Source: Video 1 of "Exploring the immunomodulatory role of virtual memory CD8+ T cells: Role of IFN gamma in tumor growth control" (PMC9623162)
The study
The authors inject mice with cDNA encoding the cytokines IL-12 and IL-18, or with empty vector as control, and examine CD8+ T cells in lymphoid organs and tumors. OT-I mice are used here; most of their CD8+ T cells carry a receptor for ovalbumin, which the tumor does not express.

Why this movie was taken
It is the control (empty vector) condition. A live 200 µm slice of a KPC pancreatic tumor, taken 7 days after injection, was kept at 37°C and imaged by confocal microscopy. Red: anti-CD8 (T cells). Blue: anti-EpCAM (tumor cells). Green: anti-gp38 (stroma). Z stacks (6-10 sections, 5-7 µm apart) are compressed into one image, every 30 s for 20 min. The opening frame shows all three colours and the last only red; the file may replay the same period with different channels (unsure). No clock or scale bar is visible in the frames seen.

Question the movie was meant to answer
Where are the CD8+ T cells relative to tumor cells and stroma, and how, if at all, do they move?

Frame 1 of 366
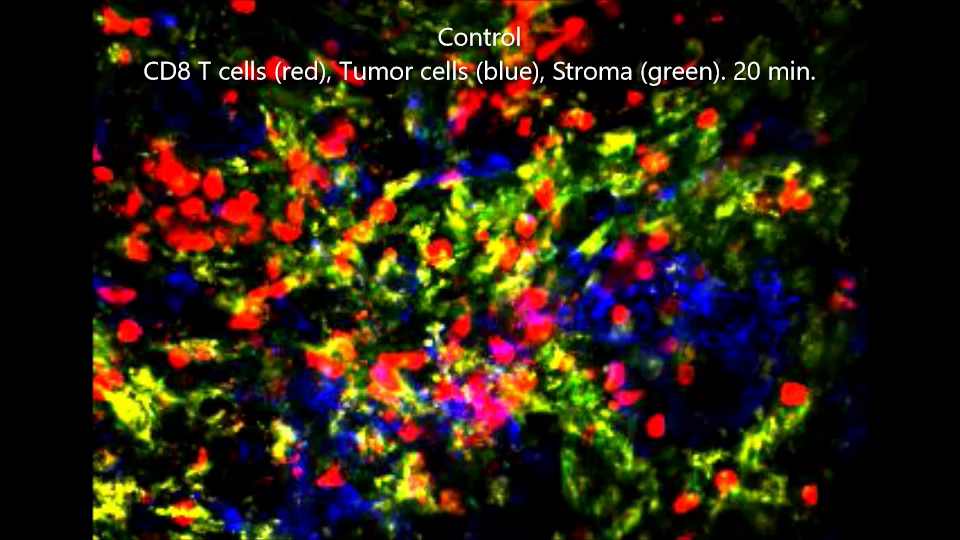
This slice holds a pancreatic tumor's three interacting compartments: EpCAM-positive carcinoma cells in nests, gp38 (podoplanin)-positive stroma, largely fibroblasts, and CD8+ T cells that entered before slicing. In other tumors, T cells crawl by actin-driven amoeboid movement, steered by chemokines and matrix fibers, and dense stroma can hold them away from tumor nests. They usually slow or stop where their receptor finds antigen. Here most CD8+ T cells should be OT-I cells specific for ovalbumin, which the tumor lacks, so little antigen-driven arrest is expected. With empty vector and no IL-12/IL-18 boost, the movie sets the baseline for T-cell position and movement.

CD8+ T cells are already numerous but unevenly spread. Many lie among the gp38 network, and a dense group occupies an area with little of either other marker. The largest EpCAM nest has only scattered T cells over it and along its edge, while a smaller mixed region has CD8 and EpCAM signals overlapping. Because depth is compressed, overlap does not prove contact or infiltration, and shared CD8 and gp38 signal may partly be spectral spillover. Most T cells are rounded and some are elongated, perhaps polarized for crawling or squeezed by neighbours; a single frame cannot show movement.

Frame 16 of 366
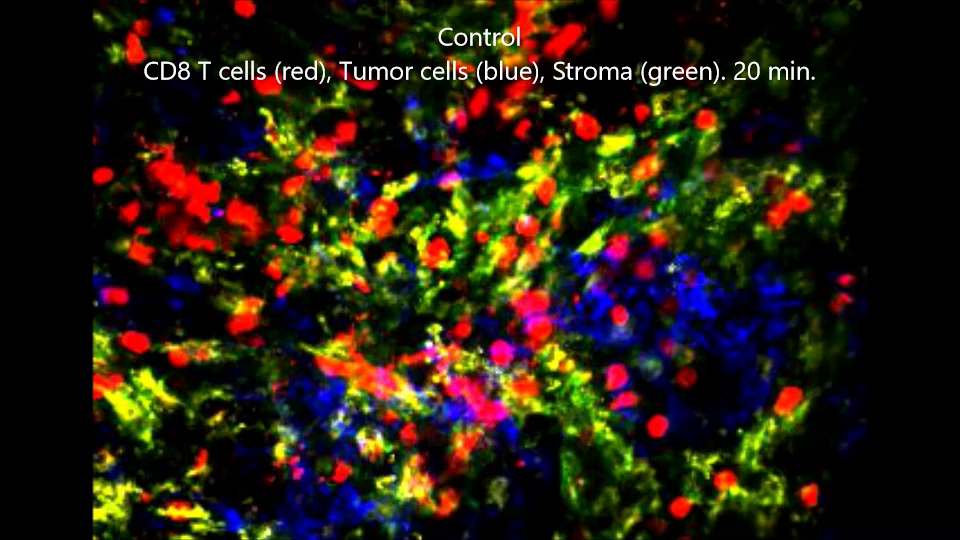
CD8+ T cells are actively reshaping and shifting locally, while the EpCAM nests and gp38 network stay in place, so this is cell motility rather than slice drift. In the dense T-cell group, neighbours slide together and close the gaps between them, yet the group does not disperse. Beside it, an elongated cell next to the stroma rounds up, and a linked chain of cells separates. In the mixed tumor-stroma region, CD8 signal stretches into a long band, probably several cells elongating or moving into line.

Cells over the largest EpCAM nest mostly hold position, and a few dim, perhaps by leaving the imaged depth. This fits restless, short-range amoeboid crawling, with actin pushing the front and myosin squeezing the rear. Crowding and matrix probably confine it. Antigen-driven arrest seems less likely given the OT-I receptor, though non-OT-I clones cannot be excluded. No T cell clearly crosses from stroma into the nest.

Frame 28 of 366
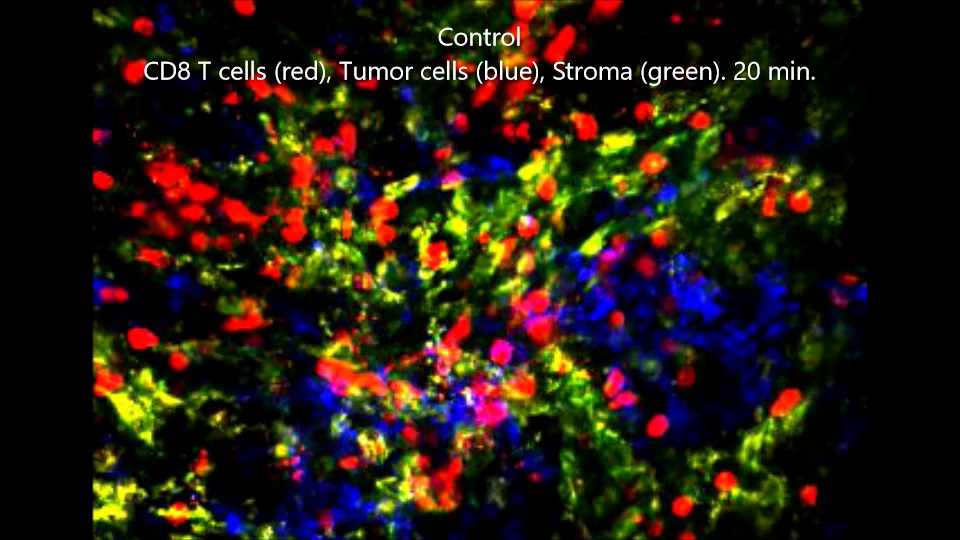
The dense CD8+ T-cell group is now loosening: cells that had closed up against each other separate into distinct bodies with dark gaps between them. A T cell on the stromal side of the group bends into a curve, then straightens into a long shape pointing toward the gp38 network. This is the kind of polarity change that actin-driven protrusion and rear contraction would produce. The earlier packing therefore looks transient, as expected for weakly adherent cells jostling rather than a stable cluster held by antigen.

Elsewhere, a T cell beside a stromal patch flattens, and a clump at the far stromal edge splits into a round cell and a narrow one. The CD8 band in the mixed region shortens and breaks up. The gp38 strands seem to fade abruptly at the last step, but gp38 and EpCAM images renew only at every third CD8 image, so this is steady fading seen late and does not put the gaps in doubt.

Most T cells over the largest EpCAM nest and its lower edge still hold position, though one near the edge elongates. None clearly enters from the stroma, so movement remains mostly local.

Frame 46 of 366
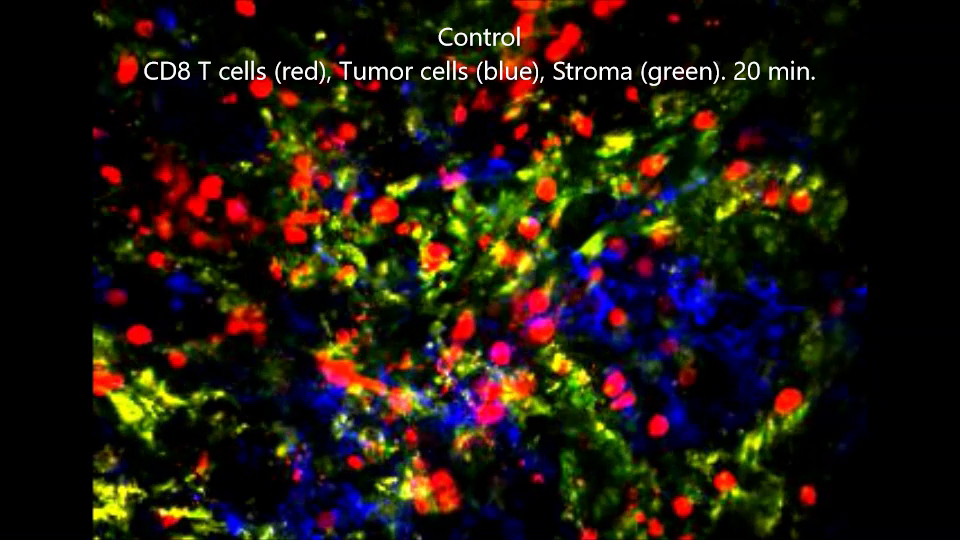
The T cell that had pointed from the dense CD8+ group toward the gp38 network does not appear to enter it. Its long shape persists at first, then a rounded body occupies the spot, so it probably retracted its front, though identity is hard to follow in this crowd. Protrusions that collapse before gaining a foothold would give this searching in place. A passing EpCAM signal on that body could be tumor debris or overlap in depth. The group keeps opening into separate round cells, and several on its far side dim, probably by leaving the imaged depth, so true dispersal is unproven.

Two T cells begin real journeys. In the stroma above the largest EpCAM nest, one brightens out of a dim cluster and creeps a little over its own width. Near the small EpCAM patch, another parts from its neighbour and moves by a similar distance to the patch edge, where it could touch tumor cells.

At the nest itself, most T cells hold position, and the elongated one at its lower edge rounds up without entering. Baseline motility is thus mostly shape change, with a few cells stepping out.

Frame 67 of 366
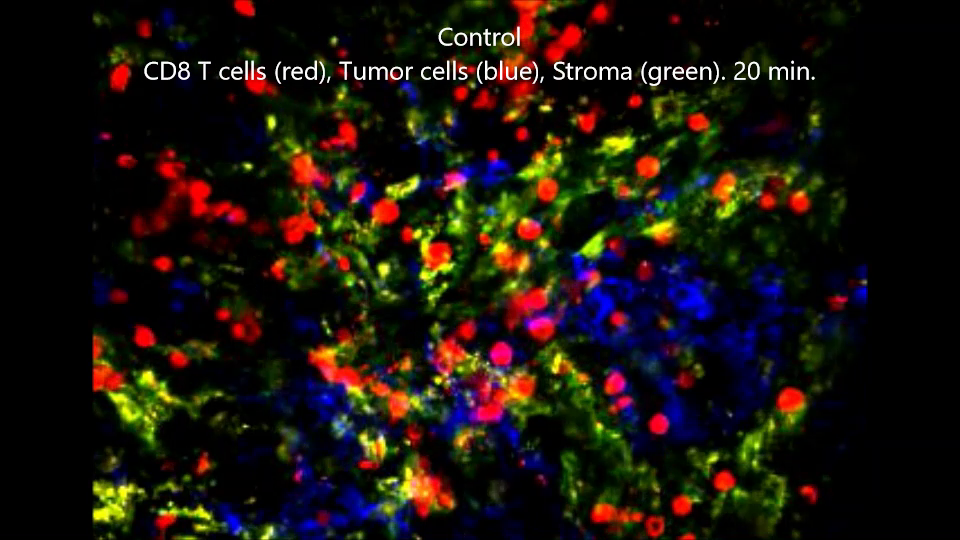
The dense CD8+ group closes up again, so its earlier opening looks like jostling rather than the start of dispersal. Its two brightest T cells, at first distinct, press into one lobed body, then a loose chain forms toward the gp38 network without entering it. Weakly adherent cells that keep protruding and retracting would pack and unpack this way. One chain member keeps a speck of EpCAM signal, which favours attached tumor debris over chance overlap in depth. A small T cell outside the group shifts inward by about its own width. Along the nearby stroma, a flattened T cell rounds up beside its neighbour, and the pair then merges into a lobed cluster.

Above the largest EpCAM nest, a T cell in the stroma creeps on by another cell width and reaches a strongly gp38-positive patch. The cell at the edge of the small EpCAM patch stays there throughout, in probable contact. At the field's lower edge, a bright T cell moves into view beside others. The clump by the stromal patch loosens into a separate cell and a dim ring, perhaps surface CD8 seen as a cell leaves the imaged depth.

T cells over the largest nest remain nearly stationary, with no clear entry from stroma.

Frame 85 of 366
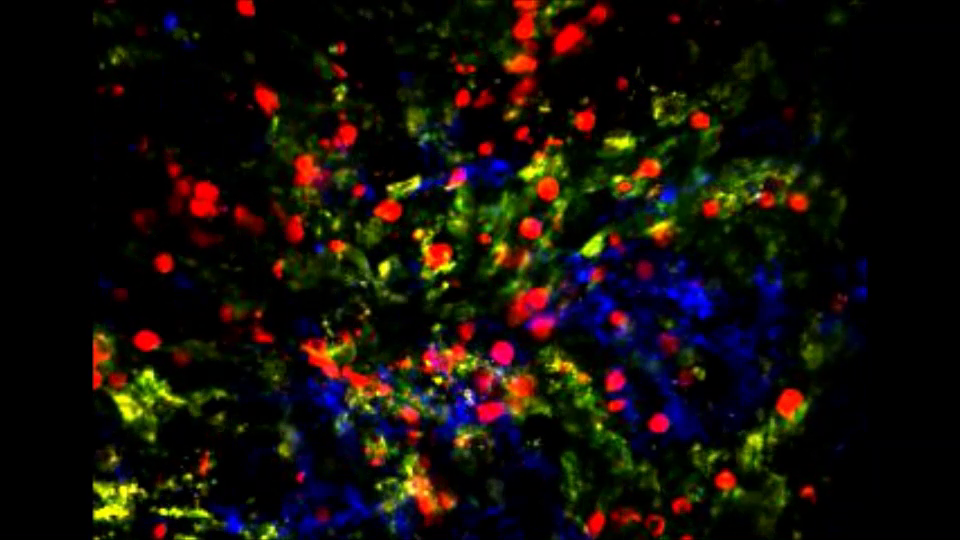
CD8+ T cells now show small but directed steps as well as shape change. One at the stromal fringe elongates and advances by about its own width, toward the tip of a gp38 strand. Another, within the stroma above the largest EpCAM nest, moves about one and a half cell widths toward the nest side, leaving the strong gp38 patch but not the stroma; it is the cell that has been creeping this way. Steady progress while neighbours hold position implies polarized crawling, perhaps guided by matrix or local chemokine; two cells cannot establish a cue. At the small EpCAM patch, the T cell that had been docked begins to draw back, so its touch does not hold it for long.

In the dense group, the loose chain breaks: the brightest cells compact into a two-lobed pair, while a dimmer, elongated member separates and lies nearer the stroma. The EpCAM speck stays by the pair, which weakens my attached-debris reading. The lobed stromal cluster separates, then leaves a single oval cell. Below it, the dim-ring cell brightens and stretches before shrinking, so my suggestion that it was leaving the imaged depth was premature.

T cells over the nest barely move; one faint cell becomes visible there, possibly from another depth, without visible entry from stroma.

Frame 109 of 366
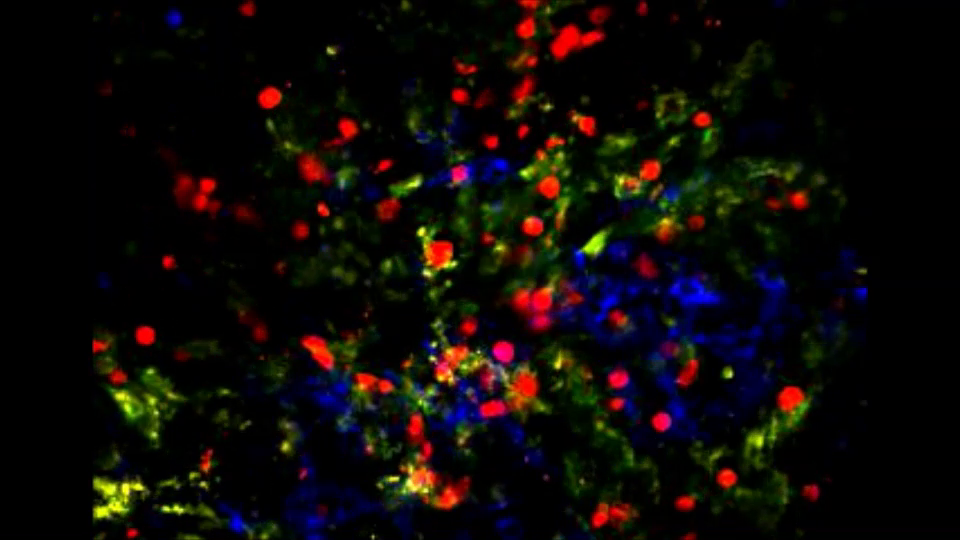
CD8+ T cells divide into pausing and travelling individuals. The cell that had been advancing toward a gp38 strand tip rounds up and then barely moves, as in a crawl-and-pause pattern in which it loses its actin-rich front. Meanwhile the T cell in the stroma above the largest EpCAM nest keeps the same general course, coming more than a cell width nearer the nest. A small T cell in the gp38 network beside the dense group moves about two cell widths and passes an oval neighbour. A third, small and previously settled beside an EpCAM spot, elongates late, trails a thin tail and pulls away. Their persistence while neighbours stay still is good evidence of polarized crawling.

In the mixed tumor-stroma region, the CD8 band separates into an elongated cell and a shorter pair, showing again that it was several T cells in loose contact. Just below, CD8 signal stretches into a column late on, perhaps a cell squeezing along a narrow gap. The dense group's bright pair changes shape without clear dispersal.

Over the nest, a faint T cell brightens and becomes elongated in place. It probably rises from another depth, since no path from the stroma is visible. All markers fade steadily, so net T-cell loss cannot be inferred.

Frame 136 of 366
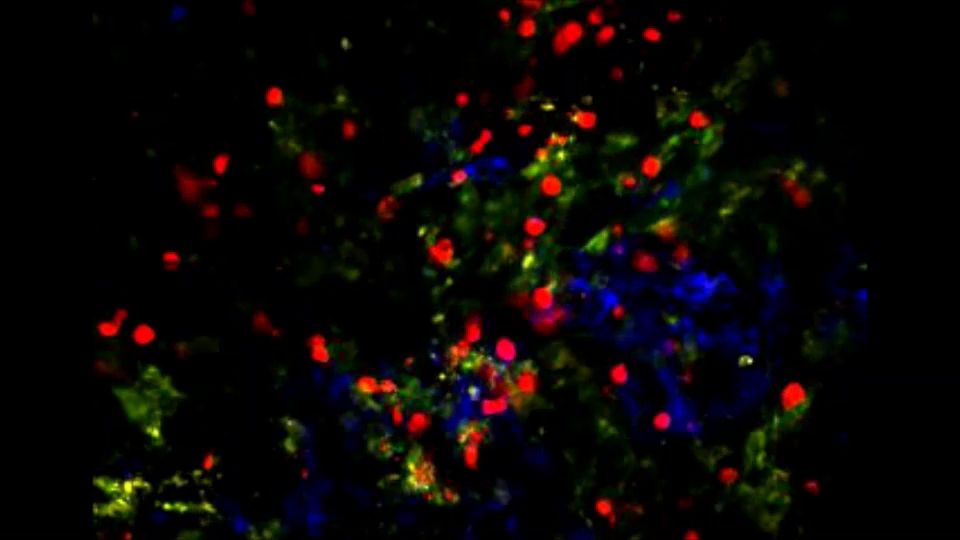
A CD8+ T cell now completes a journey from stroma to tumor edge. The cell that had been crawling through the gp38 network above the largest EpCAM nest moves about two more cell widths, slips past a stationary T cell, leaves the stroma and reaches the nest's border, about seven widths from where it set out. It ends against EpCAM-positive cells, so stroma here is passable; compressed depth cannot show whether it has penetrated the nest. Steady travel past still neighbours implies polarized crawling, although its guide is unknown.

Others travel too. The small tailed cell crosses more than two widths of sparsely marked tissue before fading. One leaves the lower stromal clump and moves about two widths to the gap beside the mixed region as a narrow body. The cell once docked at the small EpCAM patch moves away from it. The CD8 column contracts into a round cell, which gives no support to sustained squeezing. In the dense group, one member draws out as a spindle.

Over the nest, the recently brightened elongated cell thins and dims, and a small round one is nearly lost, while two rounder neighbours persist. All markers are fading, so dimming need not mean the cells left.

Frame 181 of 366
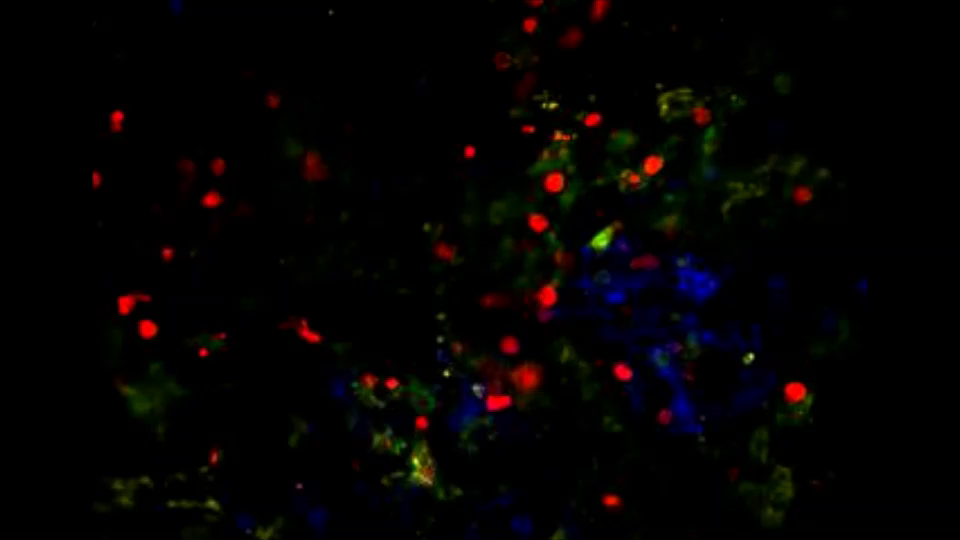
CD8+ T cells in this control tumor keep making short, individual journeys. The one that crossed the stroma lingers at the border of the largest EpCAM nest, its signal overlapping EpCAM, then shifts back by nearly a cell width and dims. Arrival at tumor cells is therefore not followed by visible advance into the nest or lasting arrest, as might be expected if it finds no antigen, though fading hides its fate.

Another T cell leaves the stromal edge of the mixed tumor-stroma region, narrows, and advances steadily by nearly two cell widths toward the T cells at the nest border. It then stalls in the gap and dims. Farther out in sparsely marked tissue, a T cell becomes visible and moves steadily by more than its own width, while a two-lobed cell slides past a nearly stationary neighbour. With most other T cells holding position, these are independently polarized crawlers. Their differing headings give no evidence for one shared attractant.

Most T cells beside the nest stay put, and one over it flattens without travelling. The dense group resolves into a few separate bodies. The small EpCAM patch, gp38 network and T cells fade together, so bleaching is likelier than tissue loss.

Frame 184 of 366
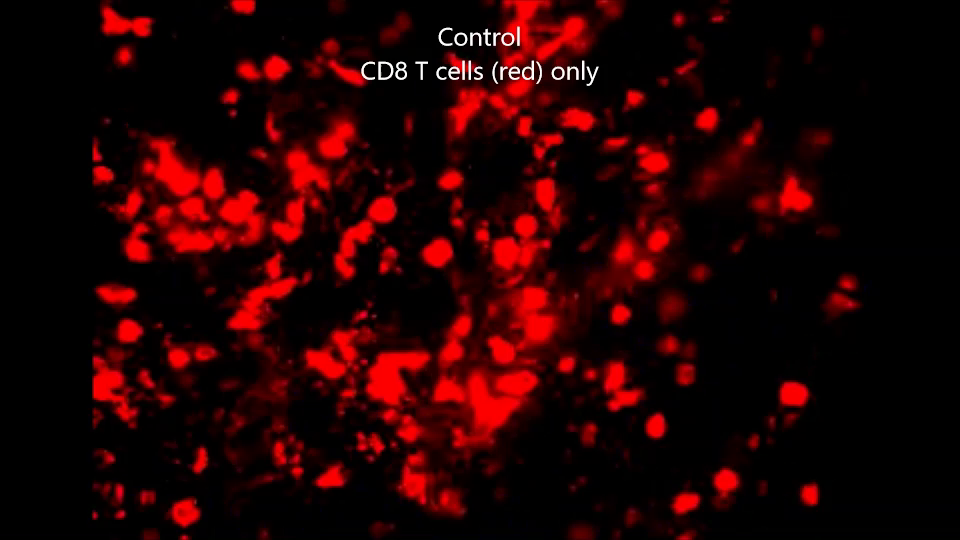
The CD8+ T-cell population has not suddenly expanded: the film has changed to its CD8-only version of the control slice, restarting from the first time point. T cells lie where they did at the very start, including the large round cell at the outer edge of the nest region, and the dense group that had faded to a few cells is packed again. No proliferation or recruitment could refill it within three frames, so this step carries no information about movement.

Without the other markers, the T cells' uneven distribution is plainer. They crowd the sparsely marked tissue and the mixed tumor-stroma region, while the area of the largest EpCAM nest holds scattered, mostly separate cells. That could reflect stromal retention or poor entry into the nest, but one position map cannot separate these. Most bright gp38 strands that also seemed CD8-positive show little CD8 here, so that overlap was largely spillover or display rather than T cells. Brighter display merges neighbours into continuous masses, so these need not be tight clusters, and small CD8 specks may be debris or parts of cells at other depths.

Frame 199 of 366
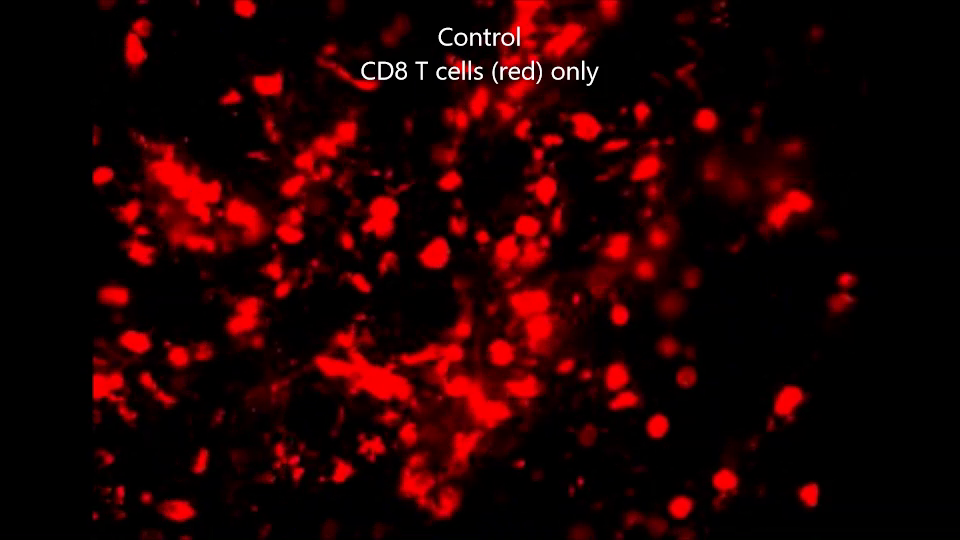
The CD8+ T cells repeat the opening behaviour: the dense group closes its gaps, the chain beside it breaks, the elongated neighbour compacts and the mixed-region band forms. This supports a replay of the same period, so it refines the earlier account rather than adding independent evidence.

The chain's nearest member first links with a large round T cell, then draws up against it as a second lobe, while the trailing members are left behind as small separate bodies. That is probably one cell shortening or crawling toward its neighbour while weak contacts give way. In the mixed region, the band arises gradually as two neighbouring CD8-positive masses stretch and close the space between them, so at least two T cells probably overlap or align.

The large T cell at the outer edge of the nest region also elongates, largely in place, perhaps polarizing without gaining traction. Most cells in the nest area barely travel, though without EpCAM and gp38 their tissue contacts cannot be judged here.

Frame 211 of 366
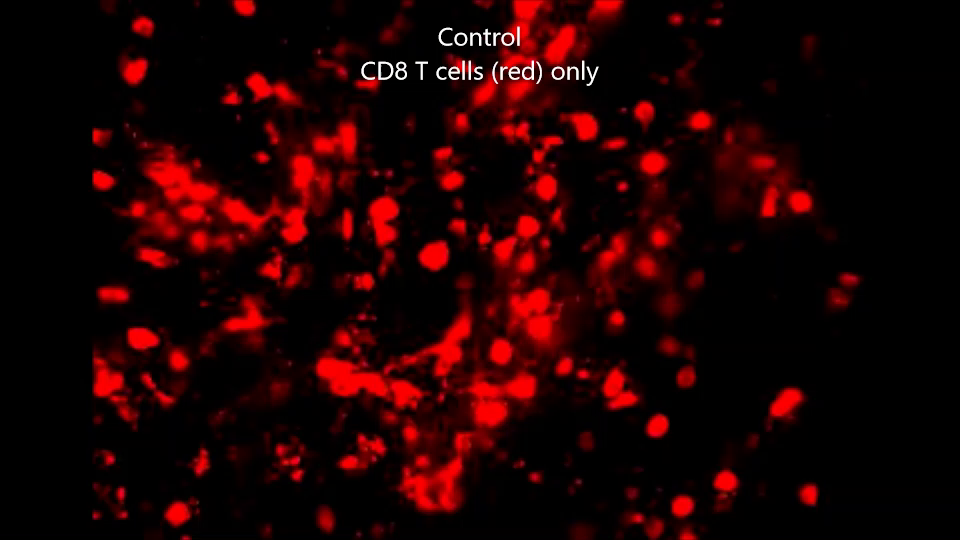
The CD8+ T cells polarize and rearrange within the dense group. One on its stromal side curls into a hook, then straightens, and in the last step a thin CD8-positive process bridges it to a neighbouring T cell. This is the bend-and-extend move described in the three-marker version. Here its tip seems to meet another T cell, so pointing toward the gp38 network need not have meant seeking stroma. The process is probably an actin-driven protrusion, although it could belong to the neighbour or be overlap in depth.

The rest of the group comes apart into separate bodies, again fitting weak, temporary contacts. A flattened T cell outside it lengthens and resolves into a bright body and a dimmer one, more likely overlapping neighbours than a division. In the mixed region the band breaks up while CD8 signal beside it stretches obliquely, and the clump at the far edge splits.

Most T cells in the nest area barely travel.

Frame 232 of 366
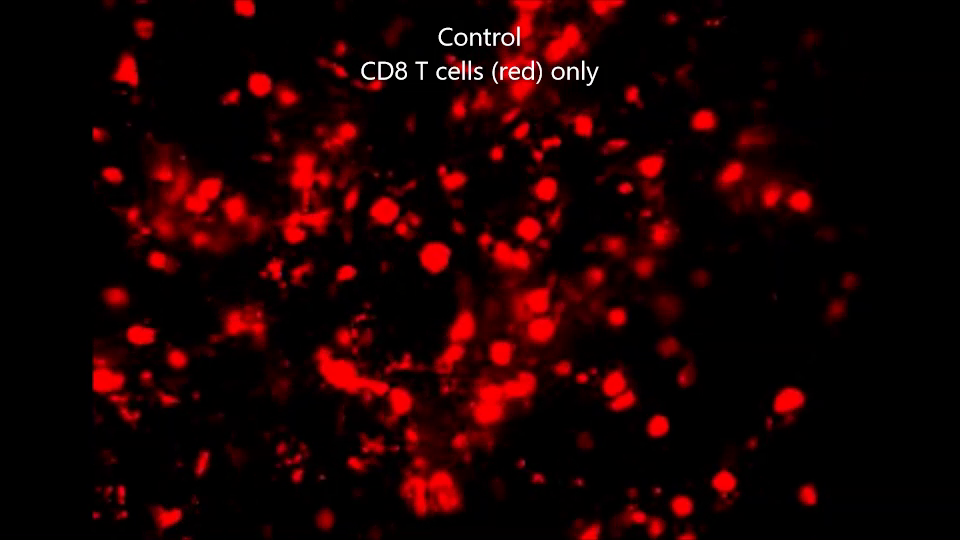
The CD8+ T cells touch and let go rather than settle into stable pairs. The thin bridge between the dense group and its neighbour breaks almost at once. Part of it stays as a stub on the neighbour, so that cell probably supplied some of the process. The elongated group member then shortens into a round body, supporting the earlier inference of a retracted front. The neighbour draws in its stub, then later flattens away from the group, as a cell repolarizing might.

Other group members separate, while those on the far side blur and dim. Bright T cells nearby persist, so movement in depth or local focus change is likelier than cell loss.

In the mixed region, the oblique CD8 extension withdraws early and the remaining column becomes two bodies, again suggesting loosely apposed cells. Across the field, a T cell in a dim cluster brightens and creeps about one cell width away while a round neighbour stays put, consistent with independent polarized crawling. Most others barely travel.

